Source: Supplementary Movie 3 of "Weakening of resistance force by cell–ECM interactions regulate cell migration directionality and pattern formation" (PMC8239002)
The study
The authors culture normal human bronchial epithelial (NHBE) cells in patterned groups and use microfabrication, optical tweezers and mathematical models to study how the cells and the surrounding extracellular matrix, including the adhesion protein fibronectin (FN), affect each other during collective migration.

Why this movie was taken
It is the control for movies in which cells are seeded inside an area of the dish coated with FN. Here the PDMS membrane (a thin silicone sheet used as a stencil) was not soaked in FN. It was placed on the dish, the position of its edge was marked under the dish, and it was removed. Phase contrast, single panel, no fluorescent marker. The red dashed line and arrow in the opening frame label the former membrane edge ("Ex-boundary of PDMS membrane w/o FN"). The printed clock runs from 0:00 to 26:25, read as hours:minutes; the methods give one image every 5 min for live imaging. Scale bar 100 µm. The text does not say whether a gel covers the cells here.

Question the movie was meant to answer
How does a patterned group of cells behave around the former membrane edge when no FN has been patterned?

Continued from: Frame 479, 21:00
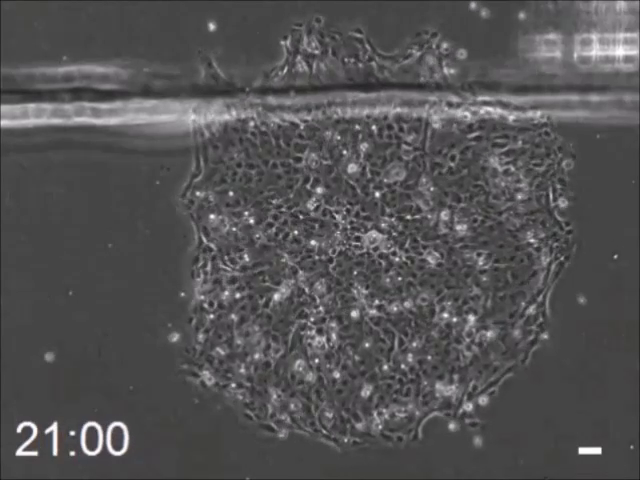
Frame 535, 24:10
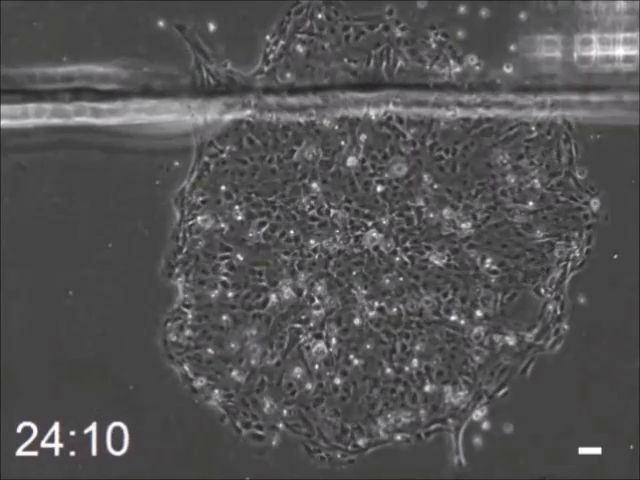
The bronchial sheet is consolidating its crossing, turning separate fingers into continuous tissue beyond the former membrane edge. The concave border between the first two fingers fills in, most clearly after 23:05, merging them into a broad lobe whose front leaves view after gaining at least 75 µm. Followers and lateral spreading probably close such gaps. The third projection lengthens by roughly 150 µm as a stream of elongated cells, with a smooth, probably tense arc joining it to the lobe. The corner nearest the opposite flank has yet to cross visibly.

Both flanks advance about 90 µm and the rear somewhat less, including a slender strand extending from the rear. Bright interior cells hardly move, so expansion is now concentrated near the margins.

Inside the flank opposite the tear, a smooth patch opens gradually from about 22:05 to roughly 150 µm, behind aligned border cells. Outward pull probably exceeded local cell supply or junction strength, though very thin cells could still cover it.

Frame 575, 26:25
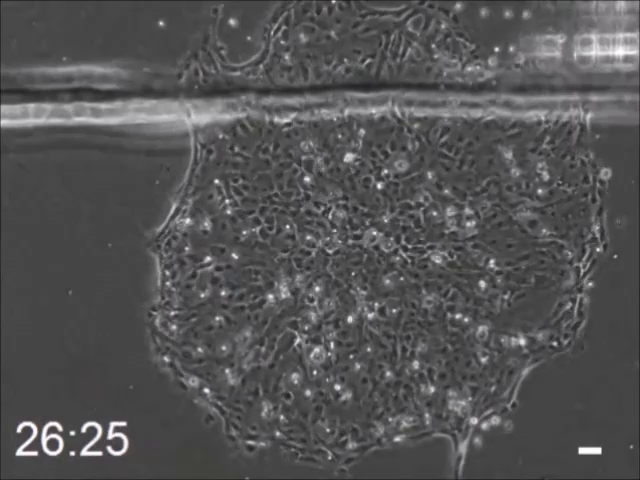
The bronchial sheet keeps expanding and consolidating beyond the former membrane edge, completing the control result: without patterned FN, the edge slows cells locally at most. The main lobe widens along the line by about 150 µm toward the flank opposite the tear. A smooth arc near the limit of view probably still separates the first two fingers' tips, so their merger was less complete than I said. The third projection loses its slanting tip: its cells gather into a broader base while a thin strand swings toward the lobe, showing that leader protrusions are labile.

The tear flank fills its notch and gains up to about 90 µm, but near the line its border stays back as a long, concave arc. A similar arc forms below a jutting point on the opposite flank, consistent with tension between anchored points.

Bright interior cells hardly move, and the smooth patch persists with blurred limits. Spreading at the margins and cell thinning therefore probably dominate; proliferation cannot be judged here.

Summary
Bronchial epithelial cells hold neighbours through cadherin junctions and grip the dish through integrins, so the sheet's shape probably reflects contraction balanced against adhesion and border protrusion. By 2:10 the cells had all but closed their internal gap with little outward movement. The tissue had already begun to flow toward the line, and from 2:50 to 6:50 the whole sheet travelled about 150 µm obliquely that way, its rear faster than its front, while its area fell by about 9%. At 4:40 one corner tore away from border cells that stayed put, suggesting patchy grip. From 7:55 protrusion prevailed: the front and then the flanks spread, the rear joined them from about 11:00–13:00, and deep cells moved less than marginal ones, so the tissue stretched and did not merely shift. The front reached the mark's near band by about 11:00, and cells appeared beyond its dark centre from about 13:40, soon as multicellular fingers. Later projections and lateral filling broadened this crossing. By 26:25 the island had widened from about 1.2 to about 2.1 mm, with flatter, sparser cells. Thinning probably contributed most; proliferation was not measured.

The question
Without patterned FN, the group crosses the former membrane edge and keeps expanding beyond it. The movie shows clearly that this edge is not a lasting barrier: cells enter the band by 11:00–13:10, a finger passes it by 14:10, and a broad lobe lies beyond it at 26:25. It only partly answers whether the edge has any influence. The visible front hardly advanced between about 11:40 and 13:10, close to the labelled edge, but glare could have hidden thin tips. Crossing was uneven, starting as separate fingers, yet similar points and arcs formed on flanks far from the line, so unevenness needs no edge effect. In the paper's FN counterpart (Supplementary Movie 2) border cells instead elongate along part of the FN boundary and still lie there at the end, over four hours later, while another part passes it. That contrast supports an effect of FN, but it compares one island with one island; replicates are needed.

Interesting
Translation and tightening precede spreading (2:50–7:55). The sequence is clear; its cause is not. It is not a general delay: an uncovered island in Supplementary Movie 4 spreads from the start, whereas a Matrigel-covered one in Movie 5 first shrinks and loses border cells, as here. Whether a gel lay over these cells is not stated, so the early phase could reflect a cover, weak starting adhesion or slow assembly of the cells' own matrix. Repeating the control with and without gel, imaging labelled FN with traction forces, would separate these.

The torn corner is later recovered (4:40–15:50). The sheet pulls away from stationary border cells, then spreads back to them. I am confident of the sequence, less so that strong local adhesion explains it. Paxillin and E-cadherin reporters would show whether grip is stronger, or junctions weaker, at the tear.

Smooth concave borders recur between jutting points, while a sparse patch opens inside one flank (24:10) and the centre hardly moves. This suggests tension-bearing borders stretching tissue faster than cells can fill it. I am moderately sure of tension, unsure whether the patch is bare. Actin imaging with laser cuts would test the arcs; a membrane dye would test the patch, and EdU would measure proliferation.

